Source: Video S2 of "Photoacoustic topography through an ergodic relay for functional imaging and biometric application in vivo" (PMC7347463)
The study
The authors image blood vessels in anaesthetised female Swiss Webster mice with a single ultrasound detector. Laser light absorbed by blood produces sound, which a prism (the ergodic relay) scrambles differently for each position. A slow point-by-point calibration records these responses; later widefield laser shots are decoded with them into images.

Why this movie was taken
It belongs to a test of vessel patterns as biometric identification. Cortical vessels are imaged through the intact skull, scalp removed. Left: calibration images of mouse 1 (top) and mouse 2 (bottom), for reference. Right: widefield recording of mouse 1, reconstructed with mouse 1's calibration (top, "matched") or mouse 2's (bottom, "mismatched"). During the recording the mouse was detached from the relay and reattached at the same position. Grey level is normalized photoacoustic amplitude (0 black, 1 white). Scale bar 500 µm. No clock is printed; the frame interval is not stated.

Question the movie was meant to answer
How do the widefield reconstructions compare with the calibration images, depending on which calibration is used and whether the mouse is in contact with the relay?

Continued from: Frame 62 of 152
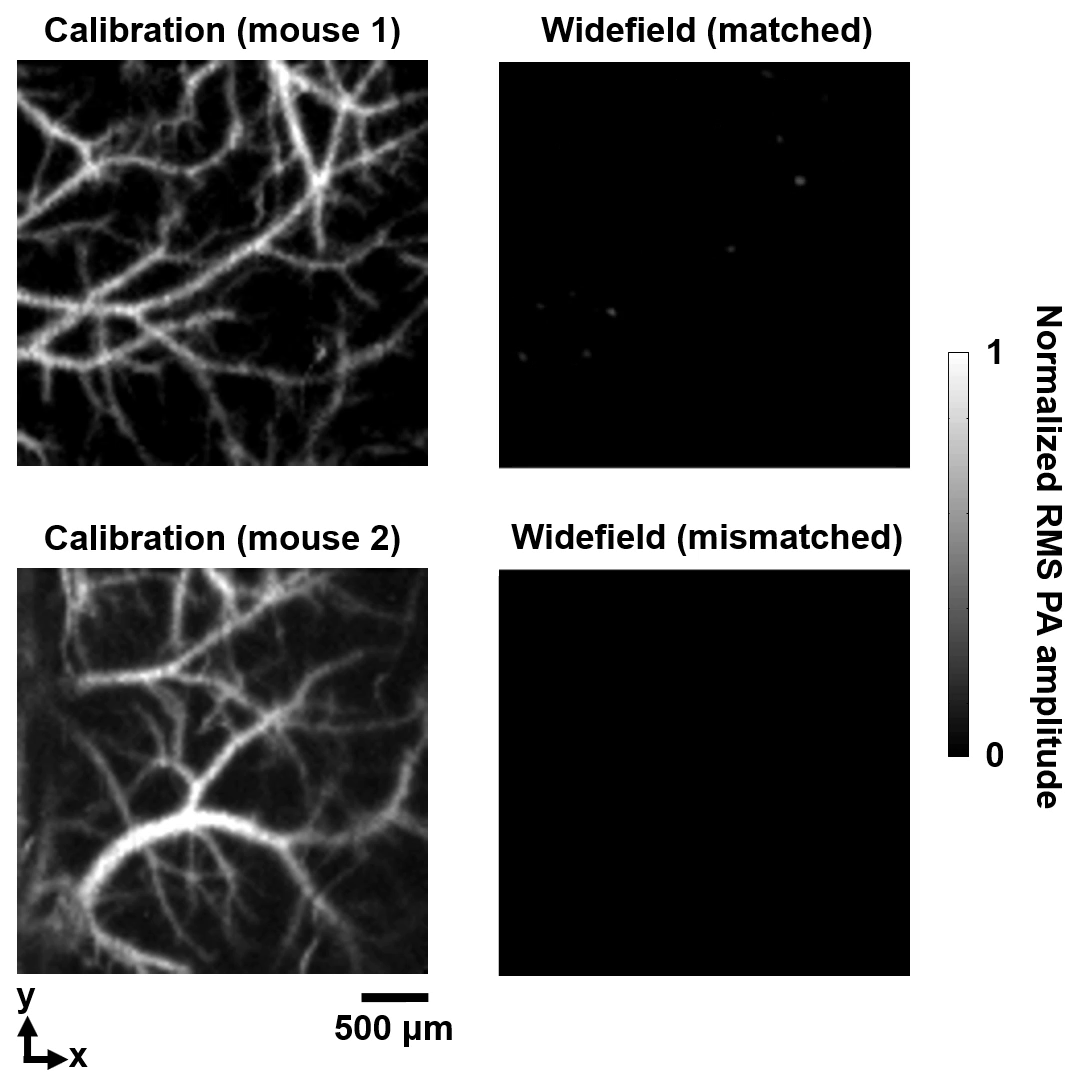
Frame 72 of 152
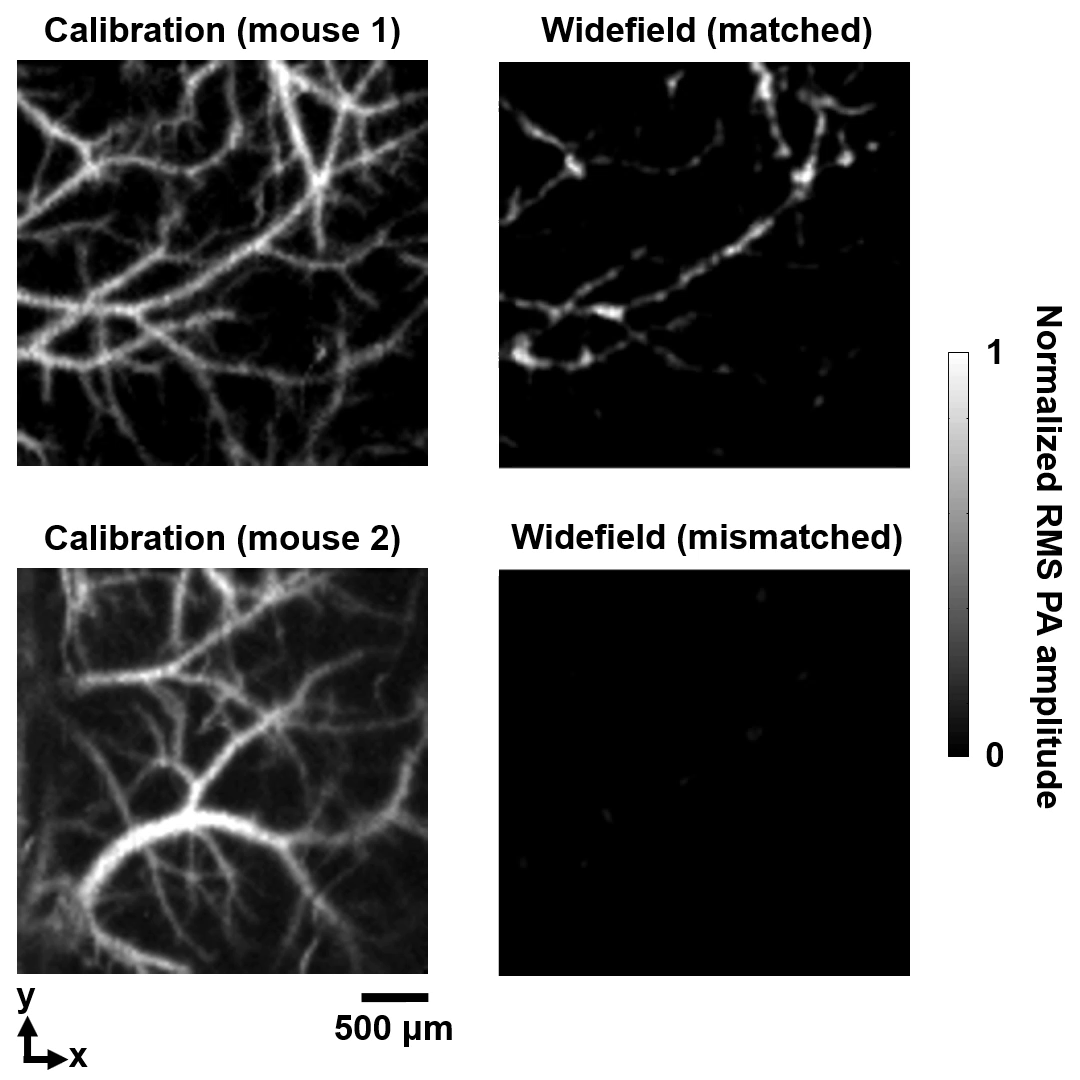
Mouse 1's head has probably been reattached to the relay close to its original position, so sound from its blood again matches the responses stored in its calibration. The upper junction, long oblique trunk, lower-left crossing and curved lower-left vessel all return in a single step, along with the upper-left junction and fainter side branches, to roughly 60% of the starting brightness. This broad recovery supports acoustic detachment at frame 62 and argues against lasting loss of perfusion: the same vessels still hold absorbing blood. A temporary loss of laser light could look similar. Fine branches remain patchy, probably because their weaker signals are harder to decode.

Mouse 2's calibration recovers no network although the matched key works again, so contact alone is not enough and the stored key must suit the animal. That need not mean vessel layout alone. In this method the tissue resting on the prism also shapes the reverberating sound, so a calibration made on one object fails on another (PMC10098145). The few faint specks sit mostly on mouse 1's vessels, largely where mouse 2's rising branch, arch or upper branches also pass, so their joint return is compatible with chance overlap.

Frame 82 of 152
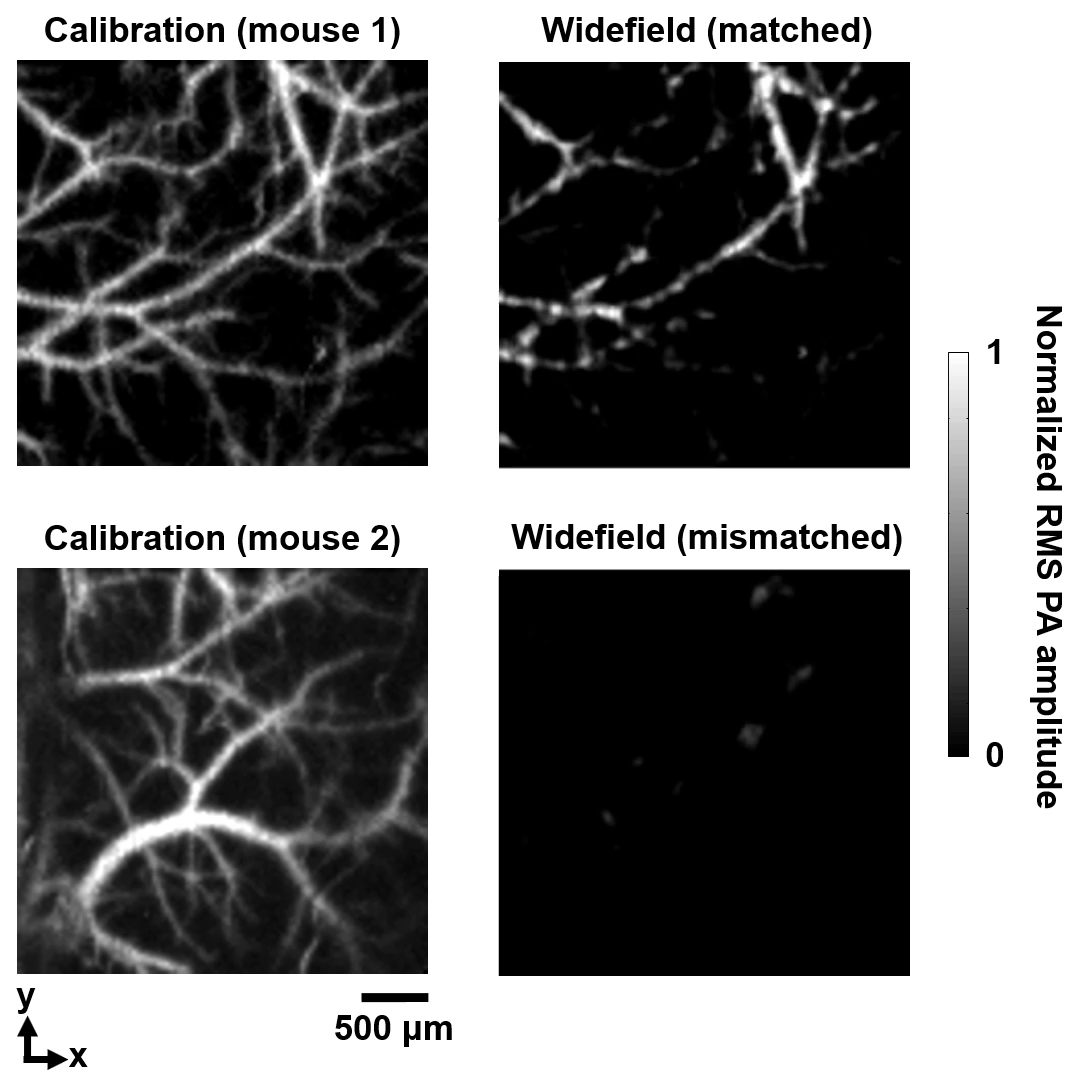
Mouse 1's head remains coupled to the relay, and its blood pattern is now recovered more fully than just after reattachment, with total decoded brightness slightly above its level at the start. With its own calibration, the trunk entering the upper junction fills in first. The junction's other arm, which had faded meanwhile, then returns, the long oblique trunk becomes nearly continuous, and a thin side branch appears from it. All of these match the reference, so contact has probably settled or signal has risen. Recovery is still uneven: the lower-left vessel breaks into beads and the branch running down and away from the crossing is mostly lost. Uniformly rising blood volume would not explain that mix, so I see no clear vascular response.

With mouse 2's calibration, the specks change places while staying about as faint as before, then brighten several-fold, still forming no network. The clearest lie where mouse 1's upper vessels and long trunk meet mouse 2's branches. Stronger sound therefore probably also raises leakage at chance overlaps, without making the wrong key work.

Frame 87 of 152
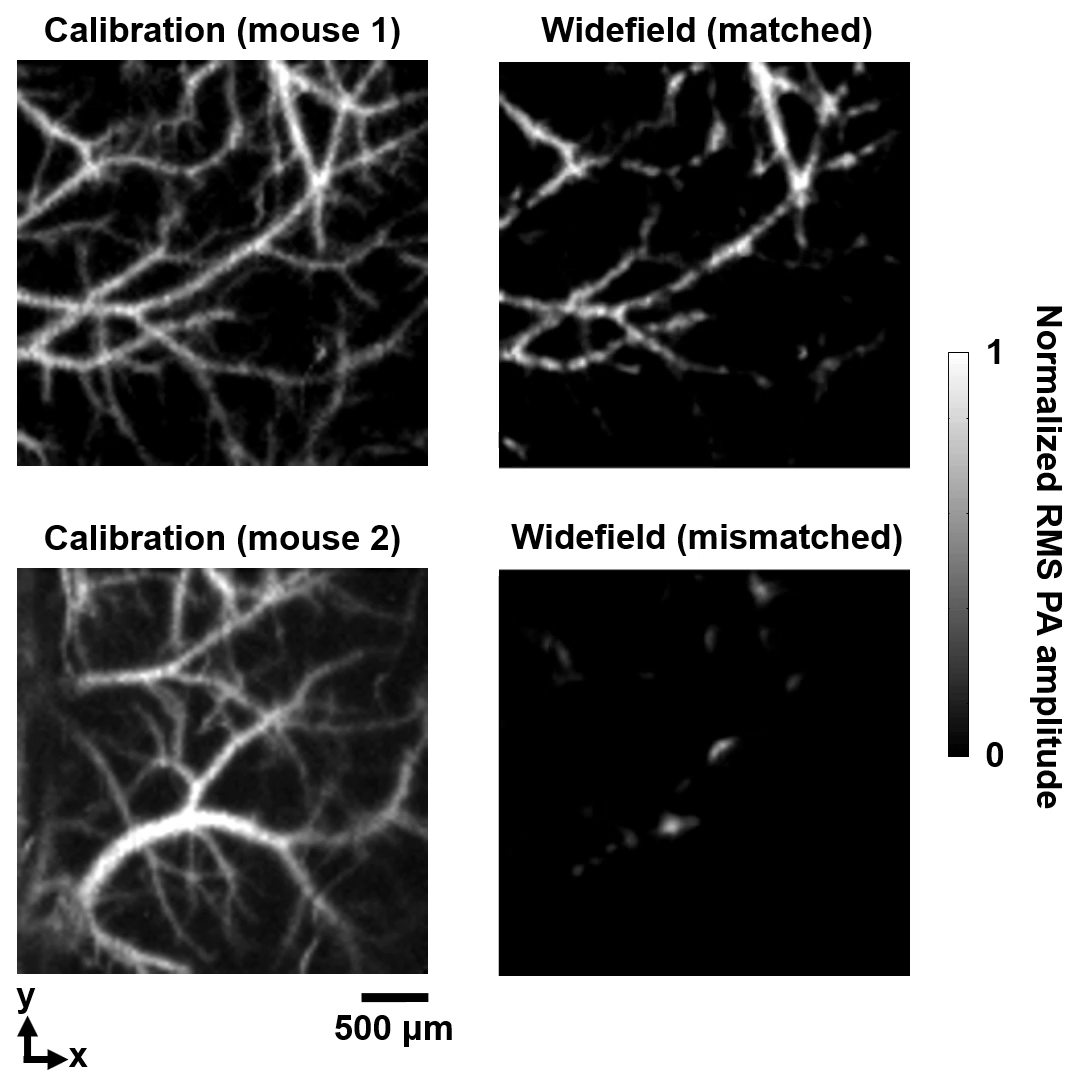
Mouse 1's head stays coupled to the relay, and its blood pattern is now decoded more completely. With its own calibration, the lower-left vessel regains its closed loop, and the branches above and below the crossing reconnect, including the downward one mostly lost at frame 82. Faint vessels also return at lower right, and the sideways branch to the right of the upper junction strengthens. A few segments weaken: the arm rising from the upper junction thins near its root and the thin side branch of the long trunk fades. A broad gain with a few opposite changes makes better coupling plus fluctuating decoding more likely than a vascular response.

Mouse 2's calibration also returns more and brighter fragments, still well short of a network. They now line up as a broken chain along mouse 2's rising branch and left arch, where mouse 1's long trunk and lower-left branches run close by. Another pair sits where mouse 1's upper-left trunk meets a mouse 2 vessel. This is probably leakage at overlapping vessels, rising with signal strength. Where two trunks run nearly parallel, it can mimic a piece of the wrong animal's anatomy.

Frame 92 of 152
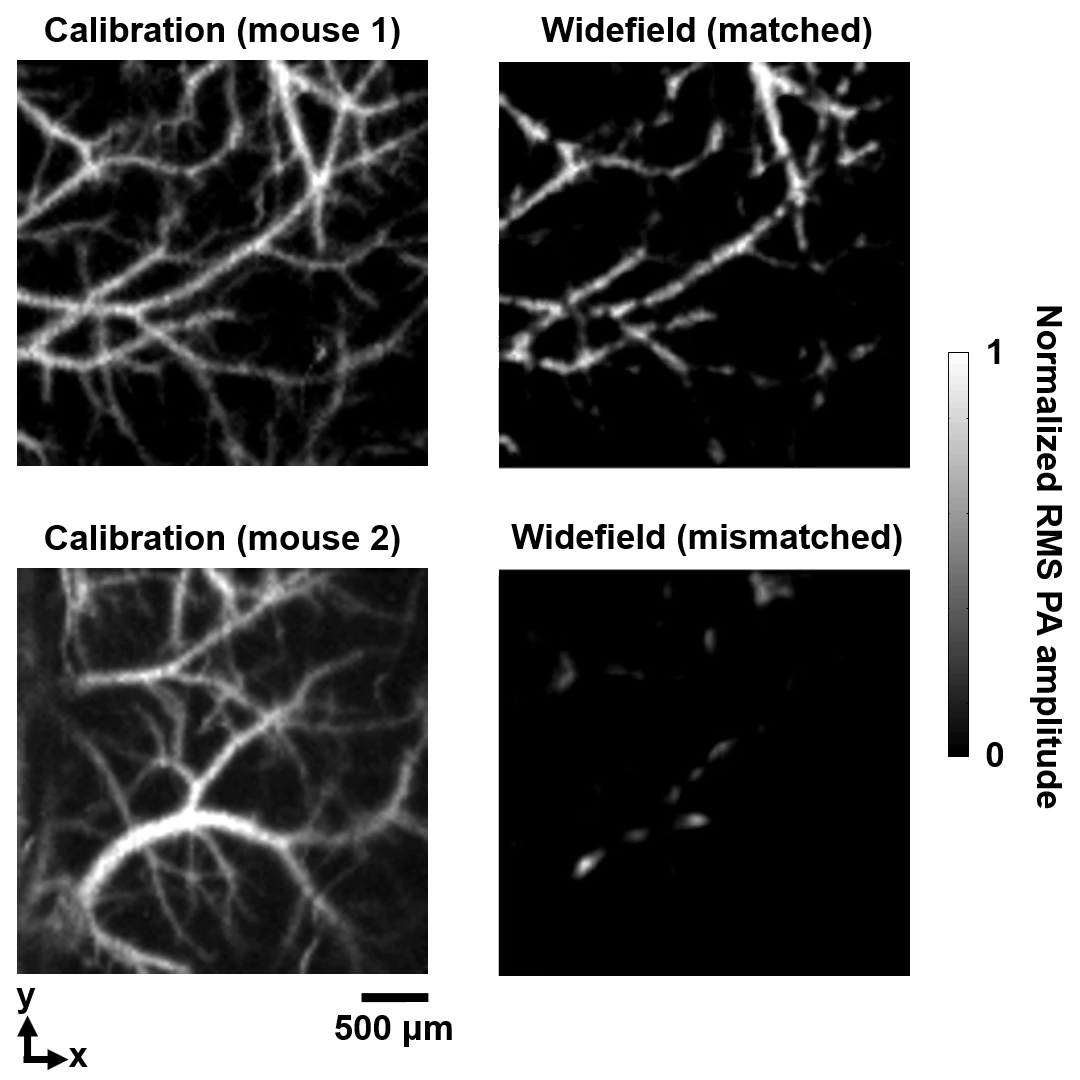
Mouse 1's vessels stay coupled and in place, but the decoded blood pattern is redistributed in a single step after holding unchanged, with little change in total brightness. With its own calibration, the curved vessel leaving the upper-left junction becomes nearly continuous, and the long trunk's thin side branch returns. The upper junction dims and its right-hand arms lose their roots, while a gap opens just right of the lower-left crossing. Neighbouring vessels changing oppositely still fits noise or slightly altered coupling better than vessel tone. Because each reconstruction is held for several movie frames, the single step says nothing about how quickly anything changed in the animal.

Mouse 2's calibration still recovers no network. Its fragment near mouse 1's upper junction disappears as that junction dims, while one on the left arch brightens where mouse 1's lower-left vessel strengthens. Both changes fit leakage at overlapping vessels, though earlier exceptions make such pairings only suggestive.

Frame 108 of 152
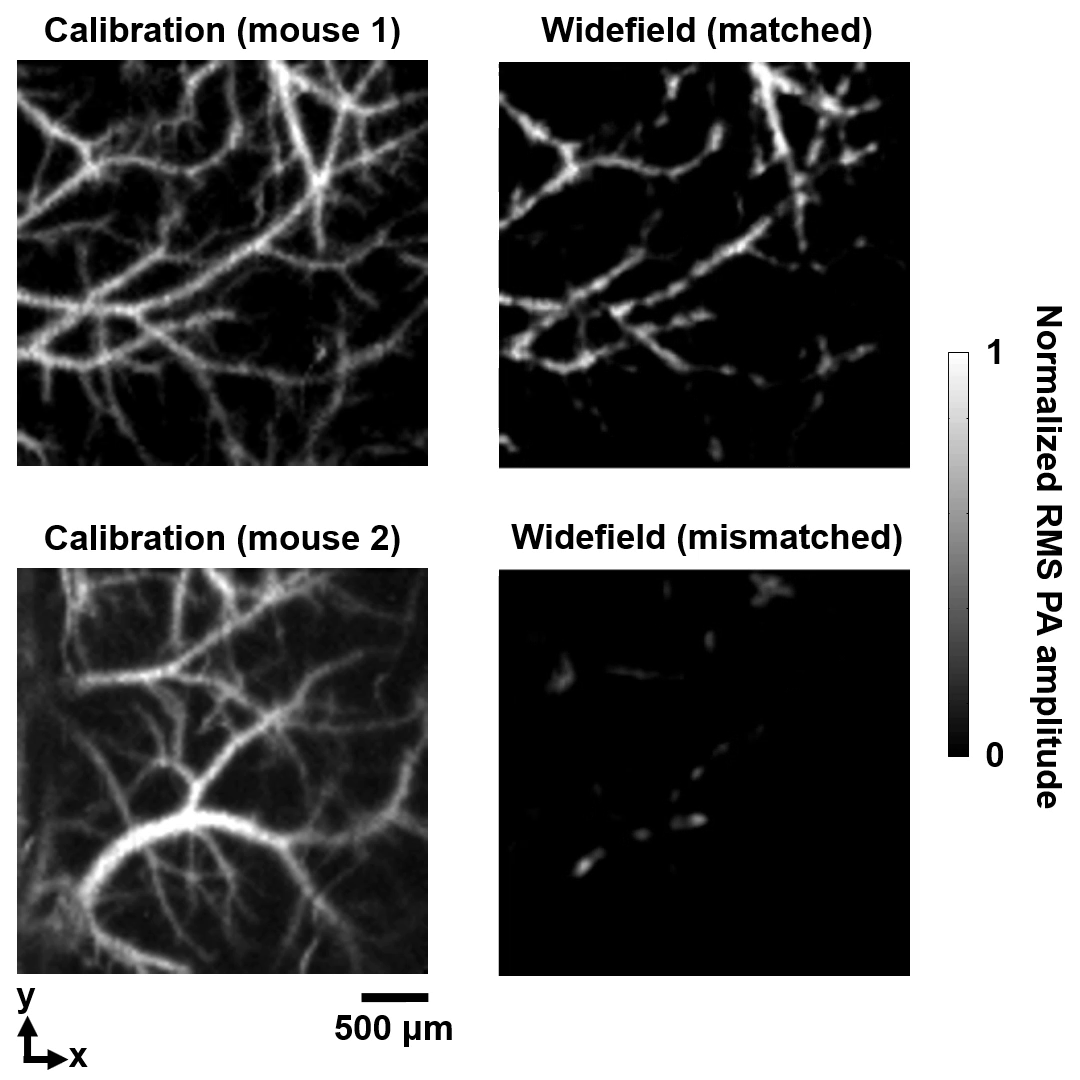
Mouse 1's blood-filled vessels stay coupled to the relay, and the decoded network has settled into a plateau after reattachment, with no vessel clearly gained or lost. Successive reconstructions are now almost copies of one another, far more alike than those before detachment. Its own calibration keeps recovering the long oblique trunk, the crossing, the curved vessel from the upper-left junction and the closed loop at lower left. Some small changes reverse, such as the gap just right of the crossing, which partly fills and reopens. The upper junction instead dims steadily by about a third, and its link to the long trunk weakens with it. Such small changes at fixed sites again suggest noise or slight coupling changes, and give no evidence of a vascular response. The new steadiness suggests that much of the earlier patchiness came from unsettled contact or weak signal.

Mouse 2's calibration still recovers no network. One fragment high on its rising branch fades, while a thin streak strengthens where mouse 1's curved vessel runs almost along mouse 2's upper-left trunk. That probably reflects leakage between nearly parallel vessels, as suggested at frame 87. Sustained contact has therefore not made the wrong animal's key work.

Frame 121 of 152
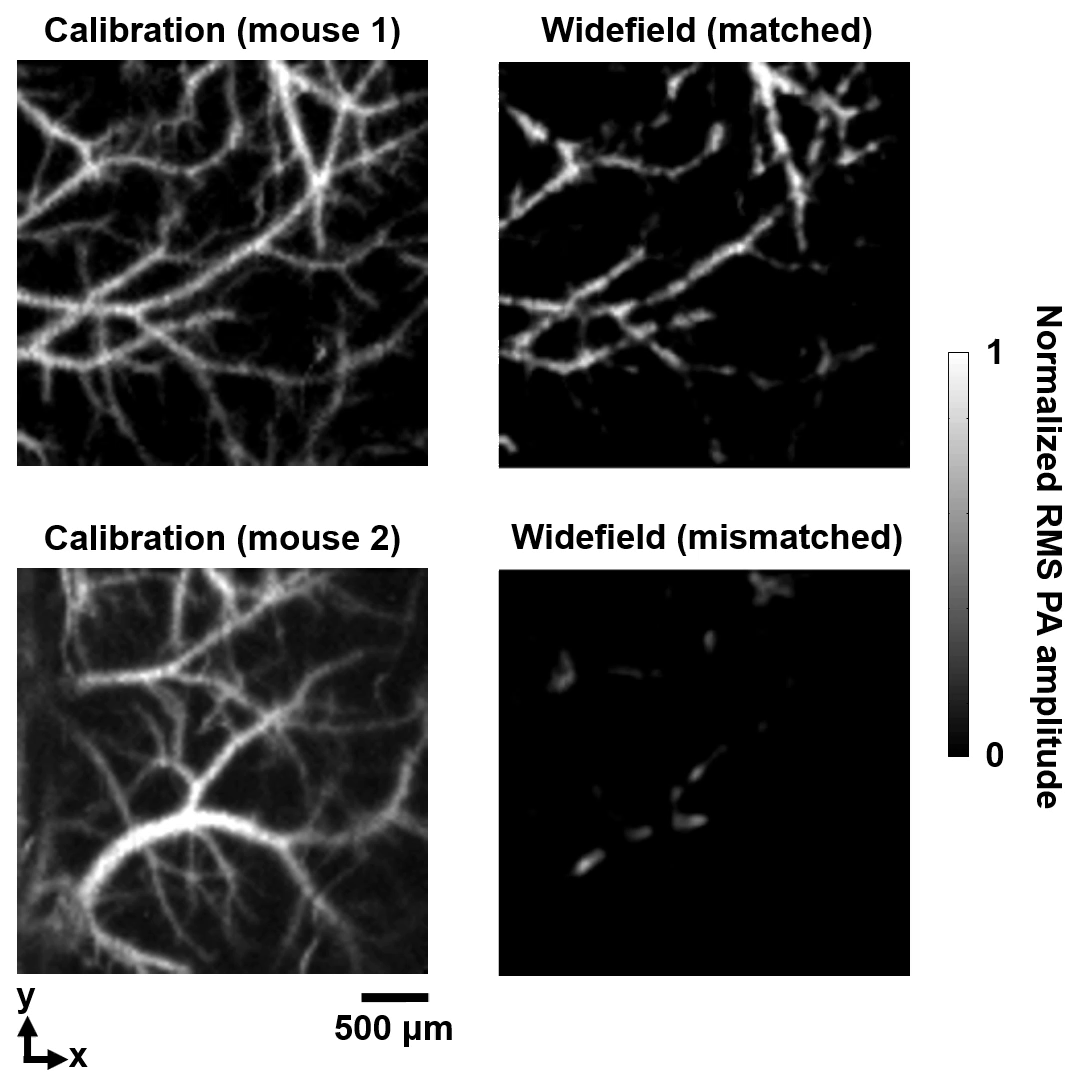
Mouse 1's head stays coupled to the relay. With its own calibration, all major vessels are still recovered at nearly constant total brightness, so the key still works well after reattachment, but different stretches decode best. The upper junction brightens again, while its link to the long oblique trunk stays weak. The gap just right of the lower-left crossing partly fills, and another opens slightly farther along, at the foot of the long trunk. The upper-left trunk breaks just before its junction, and the lower-right vessels dim slightly. Gaps that relocate along fixed, blood-filled trunks again suggest noise or slight coupling changes. The slight peripheral fading comes without any net fall in the total, so it gives no sign of a second detachment. The last reconstruction is already being held unchanged by this frame.

With mouse 2's calibration, fragments on the lower rising branch strengthen and nearly join those at the arch, while the thin upper-left streak fades a little. Mouse 1's trunk runs close by, so this is probably still leakage. It traces only a short piece of mouse 2's anatomy, and most of that network stays absent.

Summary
Haemoglobin in mouse 1's cortical vessels absorbs each laser pulse and launches ultrasound, and the relay gives each position its own acoustic signature. Decoding therefore needs absorbing blood, acoustic contact and the right stored responses. From frames 1 to 22, mouse 1's own calibration recovered its main trunks and junctions, although beaded and fluctuating, and total decoded brightness had already slipped to about 60% of its start. It fell stepwise to about 15% by frame 32 and then to scattered specks, a few percent or less, which persisted through frame 62, probably because the head was detached. The same vessels returned by frame 72, exceeded their starting brightness by frame 82, and from frame 87 held a steady plateau at about 140 to 150% of the start. Their return argues that the blood-filled network persisted and that the acoustic path was interrupted. Mouse 2's calibration gave only fragments during contact and nothing visible at frame 62. No change required altered blood flow, but absence of movement is weak evidence because decoding assigns signal to calibrated positions. The movie stops adding reconstructions at frame 118 and holds that image to its end. Real times are unknown because the frame interval is not stated.

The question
The movie answers this clearly for the comparison it makes. With contact and the matched calibration, the widefield image reproduces mouse 1's main vessels but misses many fine branches (frames 1, 17, 87, 121). With the mismatched calibration, it resembles neither animal's network. Its fragments lie mainly on mouse 2's vessels, and far more often than chance at places where mouse 1's vessels also pass (frames 87, 121), probably through leakage that grows with overall signal. When contact is apparently lost, the matched image falls to specks and the mismatched image is blank (frame 62). Contact is inferred, since the frames do not mark it. The mismatch also need not come from vessel pattern alone: in this method the object touching the prism alters the reverberating sound, so one object's calibration fails on another (PMC10098145). One mouse pair, without a reciprocal test on mouse 2, only partly supports biometric reliability.

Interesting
Recovery is fuller after reattachment (frames 87, 121) than before (frames 1, 17), especially for faint vessels. Better coupling is likely. Dilation under anaesthesia is possible, but volatile anaesthetics dilate cortical arterioles and not venules in adult mice (PMC11568297), and this gain is network-wide, so I have low confidence in it. Repeated attachments with contact force measured, alongside independent imaging of vessel diameter, would separate them.

Gaps shift along trunks, and neighbouring segments change oppositely. These exchanges were large before detachment and small in the plateau, when signal was stronger, which favours noise or unsettled coupling, with moderate confidence. Local red-cell content or slow vasomotion could still contribute. A static absorbing phantom would set the noise floor, and simultaneous two-photon imaging of labelled plasma and unlabelled red cells could reveal true vascular changes.

Mouse 1's lower-left vessels appear to form a closed loop beside a crossing, in both the calibration and frame 87. Pial arteries of mice are known to interconnect as loops (PMC6026131), so this could be a collateral route, but an artery overlying a vein would look similar in projection. I am confident of the outline, not of the connection. Depth-resolved two-photon angiography and multiwavelength oxygenation imaging could decide.

